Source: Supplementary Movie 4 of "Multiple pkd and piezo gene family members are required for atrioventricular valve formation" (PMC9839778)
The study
The authors use zebrafish mutants for candidate mechanosensor genes and film living hearts to test whether these genes have a role in forming the atrioventricular (AV) valve, which lies between atrium and ventricle.

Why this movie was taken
It is part of the blood flow analysis across the AV canal. It shows the beating heart of a live pkd1a-/- mutant larva at 78 hours post-fertilization (mutant allele not stated), in brightfield with no fluorescent marker. Hearts are shown in ventral view, anterior to the top, ventricle on the left and atrium on the right. The coloured bar above the image is the authors' scoring of flow direction over three cardiac cycles: green, anterograde (atrium to ventricle); blue, null (no movement between the chambers); red, retrograde (ventricle to atrium). A black vertical line moves along the bar, and a clock in ms is printed below it. 4.13 ms per frame, about 1.63 s in total. Scale bar 50 µm.

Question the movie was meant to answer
In which direction, if any, does blood move across the AV canal at each moment of the heartbeat in a pkd1a mutant?

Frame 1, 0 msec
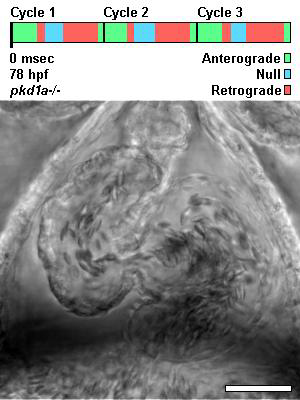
The larval heart is a two-chambered pump inside the pericardial cavity. Blood collects in the thin-walled atrium, crosses the narrow AV canal into the thicker-walled ventricle, and leaves anteriorly through the outflow tract. Each chamber has contractile myocardium lined by endocardium. Before valves form, wild-type hearts leak heavily, and reversing flow at the canal drives klf2a and valve growth (PMC2773122); endocardial leaflets are present from about 72 hpf (PMC8794269). Pkd1a is a polycystin-1 protein, a candidate force sensor often paired with the channel polycystin-2. The experiment asks whether a heart lacking it can keep blood moving one way, with unlabelled erythrocytes as natural flow tracers.

At clock 0 the atrium is large and packed with erythrocytes, probably near the start of its contraction, while the ventricle is open and only loosely filled, as expected in ventricular filling. Elongated erythrocytes line up through the canal and into the ventricle, so the passage is open. A still cannot give their direction, but the authors score this moment as anterograde. Their bar assigns a brief and a long retrograde period to every cycle. Two such periods are not themselves a defect, because the authors' wild-type heart of this age also has both; what stands out is their share, 45-50% of the mutant's cycle against 24-30% in that wild type. Leaflet structure cannot be judged clearly here.

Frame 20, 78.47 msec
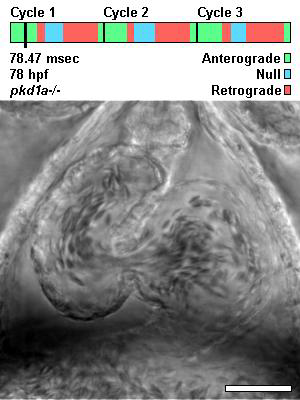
The atrium is contracting and driving blood forward into a still relaxed ventricle, which supports the earlier guess that atrial systole was just starting. Contraction appears to begin at the inflow end: the posterior, erythrocyte-packed part of the atrium empties and draws up toward the canal, while the anterior atrial wall has barely moved. This fits a wave spreading from pacemaker cells at the venous pole, although some of the posterior blood may be leaving the focal plane or slipping back toward the veins.

Flow through the canal builds up. Erythrocytes are individually distinct there at first, but by about 66 ms they blur into streaks along its axis, as fast-moving cells would. The ventricle fills with more erythrocytes along its outer curve and its wall bulges outward, so the ventricular myocardium is being stretched passively, probably because slow conduction through the canal delays its activation. Rounded canal tissue borders the open stream, so forward flow is not blocked in this mutant; sealing has yet to be tested.

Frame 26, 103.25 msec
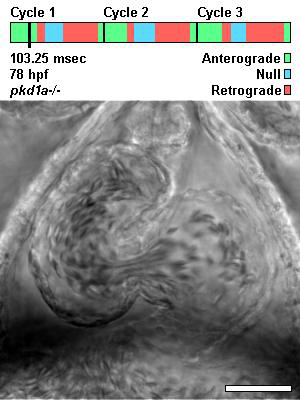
Forward filling reaches its full-stream phase here, as the main pool of atrial erythrocytes is pushed through the canal. The dense mass just upstream narrows into a funnel and thins out by 103 ms, while erythrocytes build up just inside the ventricle and along its outer curve. Cells in the converging stream blur into streaks, as expected when blood speeds up into a narrow passage, whereas those near the anterior and outer atrial walls stay sharp and move little.

The anterior atrial wall, nearly still earlier, now draws toward the canal, consistent with contraction having spread from the inflow end. The ventricle keeps enlarging, its posterior and anterior walls bulging further, so its myocardium is probably still relaxed and being stretched.

Incoming cells appear to curl briefly around the canal lip, possibly a small eddy. The canal tissue still leaves a wide path, so this mutant's forward flow looks effective; whether the tissue can close against ventricular pressure remains untested.

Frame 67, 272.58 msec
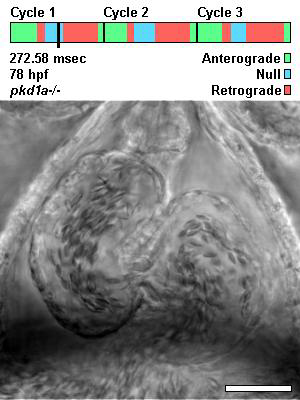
The atrium finishes contracting and then refills, while the AV canal closes and the ventricle begins to eject. By about 160 ms the atrium is at its smallest and almost cleared of erythrocytes, and the ventricle is packed. Flow then reverses briefly: from about 150 to 190 ms cells on both sides of the canal drift back, and one erythrocyte near its atrial mouth slips about 25 µm into the atrium. That timing fits atrial pressure falling before the canal has closed.

From about 200 ms the canal tissues draw together into a narrow seam and flow is scored null. At the same moment erythrocytes in the middle and anterior ventricle start moving toward the outflow tract, the anterior end draws in, and from about 235 ms the posterior wall turns inward. Faint streaks along the outflow tract by about 260 ms suggest cells are leaving. The ventricle is therefore contracting and ejecting while the mutant canal holds.

Meanwhile the atrial wall re-expands and erythrocytes stream in from its posterior end. With the canal scored null, this blood most likely comes from the veins, probably drawn in as the atrium relaxes.

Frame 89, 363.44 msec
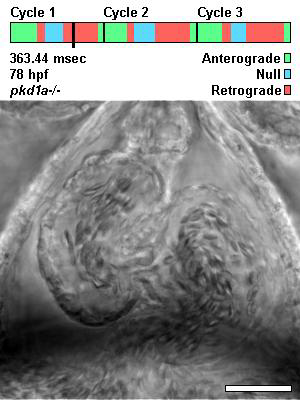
The ventricle goes on ejecting, and the canal no longer holds back all of its blood. From 272 to 363 ms its outer and posterior walls move inward, the layer between outer wall and blood looks thicker, as expected of shortening myocardium, and its erythrocyte pool thins greatly. Cells in the middle and anterior ventricle move toward the outflow tract throughout, fastest until about 310 ms and then more slowly, while dark streaks lie along the tract itself, so most of the blood probably leaves that way.

The authors' scoring changes from null to retrograde at about 305-310 ms, roughly 100 ms after ejection began and while it continues. Canal tissues stay close together, but from about 318 ms a few elongated erythrocytes near the ventricular mouth and along the narrow gap creep toward the atrium, consistent with a thin leak. The canal thus withstood the first part of ejection and starts to yield in its middle, although poor leaflet coverage and weak closure cannot be separated here.

The atrium grows denser with cells, probably from continuing venous return plus leaked blood, in unknown proportions.

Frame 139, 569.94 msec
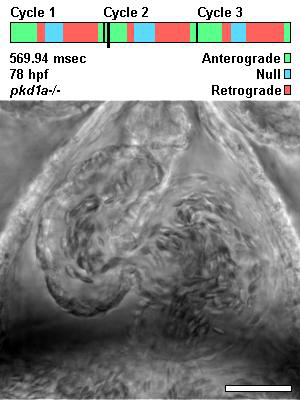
The canal fails more fully as ejection ends, then the next filling begins. The leak was thin only at first: by about 396-434 ms the canal tissues stand apart, leaving an open path along which erythrocytes blur into streaks, and flow is scored retrograde. From about 385-400 ms cells in the middle and anterior ventricle stop moving toward the outflow tract and turn back toward the canal, although the posterior wall keeps moving in until about 470 ms. Late shortening therefore seems to push blood mainly into the atrium, where the posterior cells are shoved a few micrometres back toward the veins. Leaflet tissue may fail to cover the canal, or canal muscle may be weak or relax early.

Around 467-500 ms individual cells sharpen in and beside the canal as flow slows and reverses; scoring turns anterograde near 507 ms. By 537-570 ms cells stream through again, and the canal-side ventricular tissue flattens as the anterior lumen widens, as expected of relaxing myocardium. From about 550 ms the posterior end of the atrium draws away from behind its cells, so atrial contraction is probably beginning there.

This long retrograde phase lasts about 200 ms of a roughly 540 ms cycle, but duration does not give the volume returned.

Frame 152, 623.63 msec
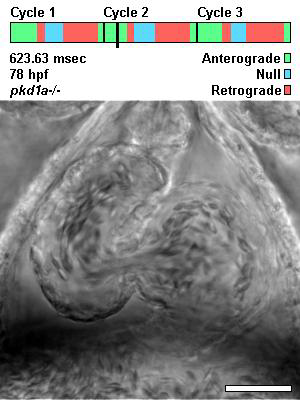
The second atrial systole drives the main forward filling, repeating the first beat's sequence. Its inflow end has already begun to draw in, and between 586 and 607 ms the posterior pool clears and the posterior wall moves up toward the canal, while the anterior wall barely moves. The repeat strengthens the case for a contraction wave starting near the veins, though some of this blood could still have slipped back into them.

The canal stream then broadens into long, blurred streaks by 615-624 ms. Ventricular cells shift anteriorly along the outer curve, and the posterior and outer walls bulge, as expected of passively stretched myocardium.

Because forward flow was scored from about 507 ms, some 40 ms before the posterior atrial wall moved, the earliest filling was probably helped by ventricular relaxation. The rounded canal tissue borders a wide stream again, so the mutant's defect still appears to lie in preventing return, not in admitting blood.

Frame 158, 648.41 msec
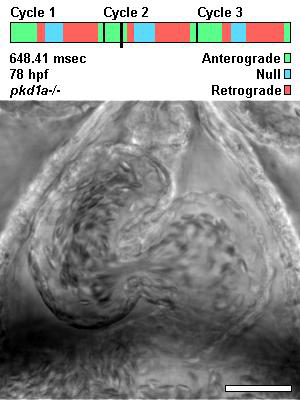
The atrial contraction wave now takes in the anterior atrium, while the canal stays open and the ventricle fills towards capacity. The anterior atrial wall, nearly still until now, draws in toward the canal, and the atrium's erythrocytes thin out and pull away from its outer wall, leaving a wider clear layer, as expected when myocardium shortens and thickens. This is the same order as in the first beat, so the inflow-to-canal sequence looks regular.

Streaked erythrocytes cross the canal throughout, matching the anterograde scoring. They pack the ventricle more densely and its posterior wall bulges further, so its myocardium is probably still relaxed. From about 632 ms, cells gather just inside the posterior canal lip, away from the main jet, and some stay sharp, as slower cells would. This strengthens the earlier suggestion of a small eddy there.

The posterior lip also becomes rounder, perhaps bent by the flow or by early contraction of canal muscle, but it does not yet narrow the stream to a seam.

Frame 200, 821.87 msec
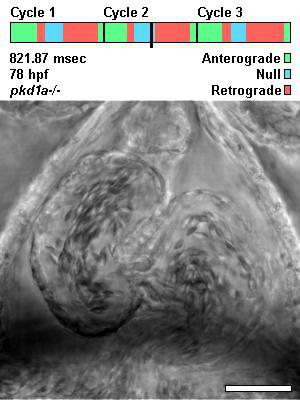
The second beat repeats the first beat's turnover: the atrium finishes emptying, the canal closes for a time, and the atrium refills as the ventricle ejects. By about 706 ms the atrium is almost clear of erythrocytes and the ventricle is packed. The authors score a brief retrograde phase around then, and cells near the canal do drift back, one of them about 30 µm into the atrium, so early backflow is real but probably small.

From about 735 ms the anterior canal tissue settles against the folded posterior lip, leaving a narrow seam, and flow is scored null for roughly 120 ms. Ejection starts at the same time: erythrocytes in the middle and anterior ventricle move toward the outflow tract from about 735 ms, fastest near 800 ms, and by 822 ms the anterior end has drawn away from the tract and the cell pool is thinning. The mutant canal therefore reproducibly holds during early ejection; whether leaflet or muscle closes it remains unclear.

Erythrocytes return along the atrium's curved walls, then crowd its posterior part, which again points to venous supply while the canal passes nothing.

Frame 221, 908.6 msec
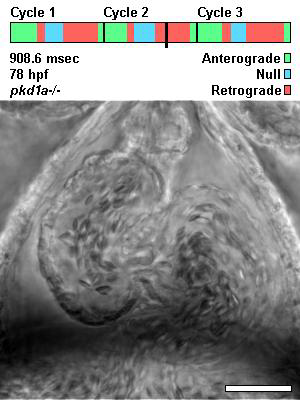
The ventricle is ejecting its second load, and the canal again begins to leak under pressure. The outer and posterior walls move steadily inward and the layer between outer wall and blood thickens, as expected of shortening myocardium. The dense erythrocyte pool thins to separate cells, mostly along the middle and anterior ventricle, while a few near the posterior wall stay sharp and barely shift. Movement in the middle and anterior ventricle is toward the outflow tract throughout, so much of the lost blood probably leaves that way.

The authors' scoring turns retrograde near 845 ms, about 300 ms into the cycle and roughly 110 ms after ejection began, as in the first beat, so the seal yields at a repeatable point in mid-ejection. Canal tissues remain close, but by 892-909 ms a few elongated cells approach the ventricular mouth and the gap looks slightly less tight. This fits an early, narrow leak rather than the open path seen late in the first systole.

The atrium grows larger and denser, probably still mainly from venous return.

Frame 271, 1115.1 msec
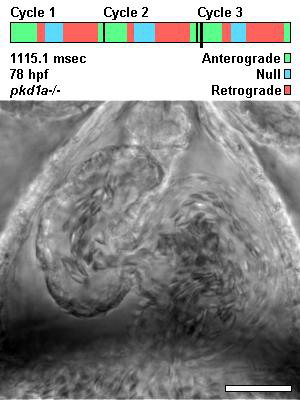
The canal's seal gives way again in late ventricular contraction, and the next filling then begins, just as in the first beat. Around 925-935 ms cells in the middle and anterior ventricle stop moving toward the outflow tract and turn back, and by 942 ms the early leak has widened into an open path between the canal tissues. Erythrocytes sweep around the ventricular inner curve and blur into streaks through it, and flow is scored retrograde. Blood that failed to leave anteriorly therefore has a low-resistance route back into the atrium, whose posterior cells are pushed slightly toward the veins until about 1010 ms.

Around 1012-1045 ms cells in the canal sharpen as flow slows and reverses, and scoring turns anterograde near 1045 ms. Backflow again lasted about 200 ms, so the failure is reproducible and not one irregular beat.

By 1082-1115 ms erythrocytes crowd the canal while the thick canal-side ventricular tissue flattens and the anterior lumen widens, consistent with relaxing myocardium. The posterior atrium is still packed, but its cells have been moving toward the canal since forward flow resumed, and from about 1095 ms its posterior end begins to draw in. Ventricular relaxation, helped by a full atrium, thus probably starts filling about 50 ms before atrial contraction joins. The canal stays open across the reversal, so missing leaflet coverage remains likely but unproven.

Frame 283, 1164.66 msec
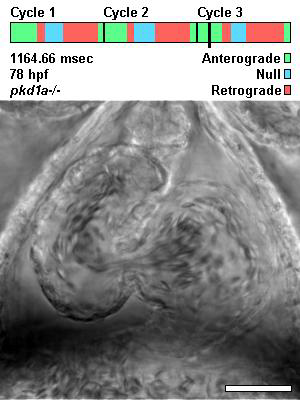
The third atrial systole spreads from the inflow end and takes over filling of the ventricle. Up to about 1123 ms, the erythrocytes already in the canal move on into the ventricle, and few follow directly behind them. From about 1132 to 1148 ms the packed inflow end of the atrium clears, and by 1156-1165 ms the remaining pool is drawn into a funnel whose cells blur into long streaks through the canal. This two-step supply supports early filling by ventricular relaxation, followed by a stronger atrial push.

The anterior atrial wall again barely moves, so the inflow-first sequence has now appeared in three beats. It comes about 540 ms after the second, consistent with a regular pacemaker, although some posterior blood may still leave toward the veins.

Ventricular erythrocytes spread anteriorly along the outer curve while the outer and posterior walls bulge, as expected of relaxed, passively stretched myocardium. The canal tissue leaves the stream open, so despite the preceding backflow, forward delivery remains repeatable in this mutant.

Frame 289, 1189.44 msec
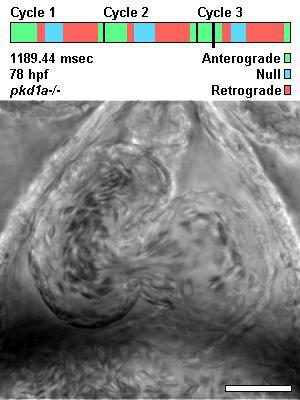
The third atrial contraction is now sending its main load through the canal. The dense erythrocyte pool upstream is drawn into long streaks that converge on the canal and fan out beyond it, and by 1189 ms the middle of the atrium is largely clear. The cells left behind form a loose ring toward the outer and anterior walls, as expected if blood in line with the canal leaves first and slower near-wall blood follows. The anterior atrial wall, still until now, pulls toward the canal, so the inflow-to-canal order holds in all three beats.

The ventricle packs with erythrocytes along its inner and outer curves, and its posterior wall bulges further, consistent with relaxed myocardium being stretched. Cells again collect just inside the posterior canal lip and sharpen there, supporting a slow zone or small eddy beside the jet.

The stream in the canal carries fewer cells by the end, although flow is still scored anterograde. The canal tissue has not closed, so this thinning probably reflects a depleted atrial supply.

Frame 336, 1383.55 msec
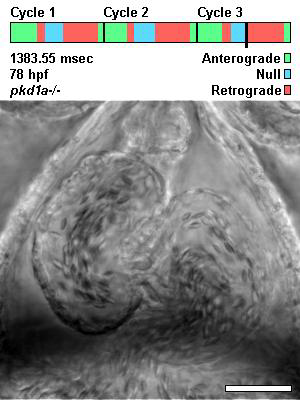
The third beat completes the same turnover: the atrium empties, the canal narrows to a seam, and the atrium refills as the ventricle ejects. By 1255 ms the atrium is nearly clear of erythrocytes and the ventricle is packed. The authors then score a brief retrograde phase. Cells beside the canal drift back from about 1230 to 1280 ms, and one near its atrial mouth can be followed slipping into the atrium at 1251-1260 ms, so a little blood returns before closure.

From about 1290 ms the anterior canal tissue lies against the folded posterior lip. Cells in the middle and anterior ventricle have started toward the outflow tract by about 1285 ms, so ejection again begins as the canal closes. Erythrocytes return along the curved atrial walls and then crowd the posterior atrium, so the supply is again probably mostly venous.

By 1384 ms the ventricle's anterior end has pulled away from the outflow tract and its pool is thinning, about 100 ms into ejection. Scoring has just turned retrograde while the seam still looks narrow. Null flow lasted only about 85 ms, the shortest of the three beats, so the duration of closure varies somewhat, although its loss in mid-ejection recurs.

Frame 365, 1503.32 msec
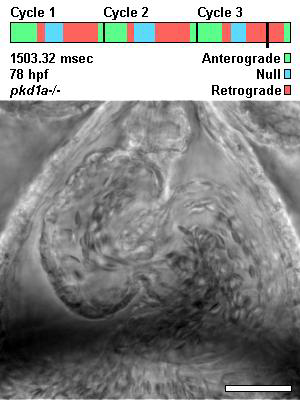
The ventricle splits its third load between two exits, mostly forward at first and then back through the failing canal. Its outer and posterior walls move inward throughout, as the myocardium shortens. Until about 1445 ms the anterior pool blurs and thins, while posterior erythrocytes stay sharp and shift little, so early ejection probably goes mainly to the outflow tract.

Scoring is retrograde throughout, but obvious cell traffic through the canal comes late. Around 1445-1462 ms the anterior canal tissue lifts from the folded posterior lip and the posterior erythrocytes are drawn toward the gap. By 1482-1503 ms they form a curved, streaked stream around the ventricular inner curve and into the atrium. The widening comes roughly 370 ms into the cycle, near its timing in earlier beats, so leakage again grows during systole. Ventricular pressure may pry apart poorly covering leaflets, or canal muscle may relax early.

A few cells near the outer wall barely move, perhaps sheltered between early trabeculae.

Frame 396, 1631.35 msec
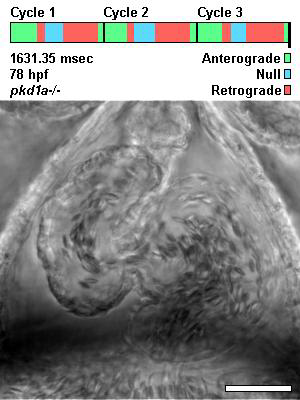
The third leak runs down as ventricular contraction ends, and forward flow is just restarting when the movie stops. Around 1503-1524 ms erythrocytes still streak from the ventricular inner curve through the open canal. By about 1569 ms those left in the ventricle sharpen into a nearly stationary crescent and few cells occupy the canal, consistent with the pressure difference fading. The ventricle therefore keeps some blood after ejecting in both directions.

Scoring turns anterograde near 1600 ms, and by 1631 ms elongated cells lie in the canal again as the canal-side ventricular tissue flattens. The posterior atrium is still packed, but its erythrocytes have been drifting toward the canal since about 1560 ms, and its posterior margin is only just becoming distinct behind them at the end. Ventricular relaxation and a full atrium probably start this filling too, with atrial contraction about to join.

All three beats share one fault: prolonged backflow of about 200-220 ms through a canal that seals during early ejection but not to its end. In the authors' wild-type heart of the same age the late backflow lasts only about 80-105 ms. This fits defective leaflets in the pkd1a mutant, but one heart of each kind cannot exclude faulty canal muscle or show that losing Pkd1a is the cause.

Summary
The heart beat three times in 1.63 s, about 540 ms per cycle (roughly 110 beats per minute), and each beat repeated one sequence. Early filling began before atrial contraction (from about 507, 1045 and 1600 ms), probably as the ventricular myocardium relaxed beside a full atrium. Atrial contraction then started at the venous end (already under way at 0, and from about 550 and 1095 ms) and spread toward the canal, driving erythrocytes into the stretched ventricle. A brief reversal followed as the atrium finished emptying (scored at about 155-197, 677-718 and 1232-1284 ms). The canal tissues then drew into a seam, and flow was scored null for about 85-120 ms. The ventricle began ejecting as the seam formed (from about 200, 735 and 1285 ms), while the atrium refilled, probably mostly from the veins. About 100 ms into ejection a narrow leak was scored; it widened into an open path (by about 396-434, 942 and 1482 ms) as movement toward the outflow tract ended, and ventricular blood turned back into the atrium. The canal thus admits blood well and holds during early ejection, but not to its end.

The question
Blood moves forward during ventricular relaxation and atrial contraction (1164.66 ms), stops during the first part of ventricular ejection (821.87 ms), and moves backward twice: briefly after atrial emptying, and then for about 200-220 ms from mid-ejection until the ventricle relaxes (scored at 363.44 ms; clearest near 396-434, 942 and 1482-1503 ms). By the scoring, retrograde flow fills 45-50% of each cycle.

The movie answers direction clearly for the main forward and late backward phases. In the brief reversals a few cells can be followed back; for the earliest leak I rely mainly on the authors' scoring. It gives no backflow volume. The authors' wild-type heart of the same age also has both reversals, but they fill only 24-30% of its cycle and the late one lasts 80-105 ms. That supports a mutant defect, but one heart of each kind cannot attribute it to loss of Pkd1a.

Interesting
1. The seal fails progressively, with scored backflow preceding the obvious opening by roughly 60-130 ms. In the wild-type heart late backflow starts as anterior movement in the ventricle ends, or up to about 30 ms earlier; here it is scored 70-90 ms before that, and the wide opening comes as ejection stops. Ventricular pressure may pry apart short leaflets, or canal muscle may relax early. The order is fairly certain, the cause unknown. Light-sheet imaging of labelled endocardium and myocardium, with calcium imaging, would separate these.

2. Forward flow restarts about 40-50 ms before the posterior atrial wall moves, so ventricular relaxation probably begins filling. The wild type fills early too, and for longer, so this is not a mutant trait; the long leak probably delays it. The late leak also pushes posterior atrial blood a few micrometres back toward the veins. I am moderately sure of the order, less of the cause. Chamber volumes and micropressure recordings in mutants and siblings would test it.

3. Erythrocytes collect and sharpen just inside the posterior canal lip during filling, suggesting a slow zone or eddy. With flow reversing twice per beat, the lip's endocardium may feel unusual shear, which could alter klf2a and leaflet growth. The slow zone is likely, the effect speculative. Particle tracking with a klf2a reporter would test it.

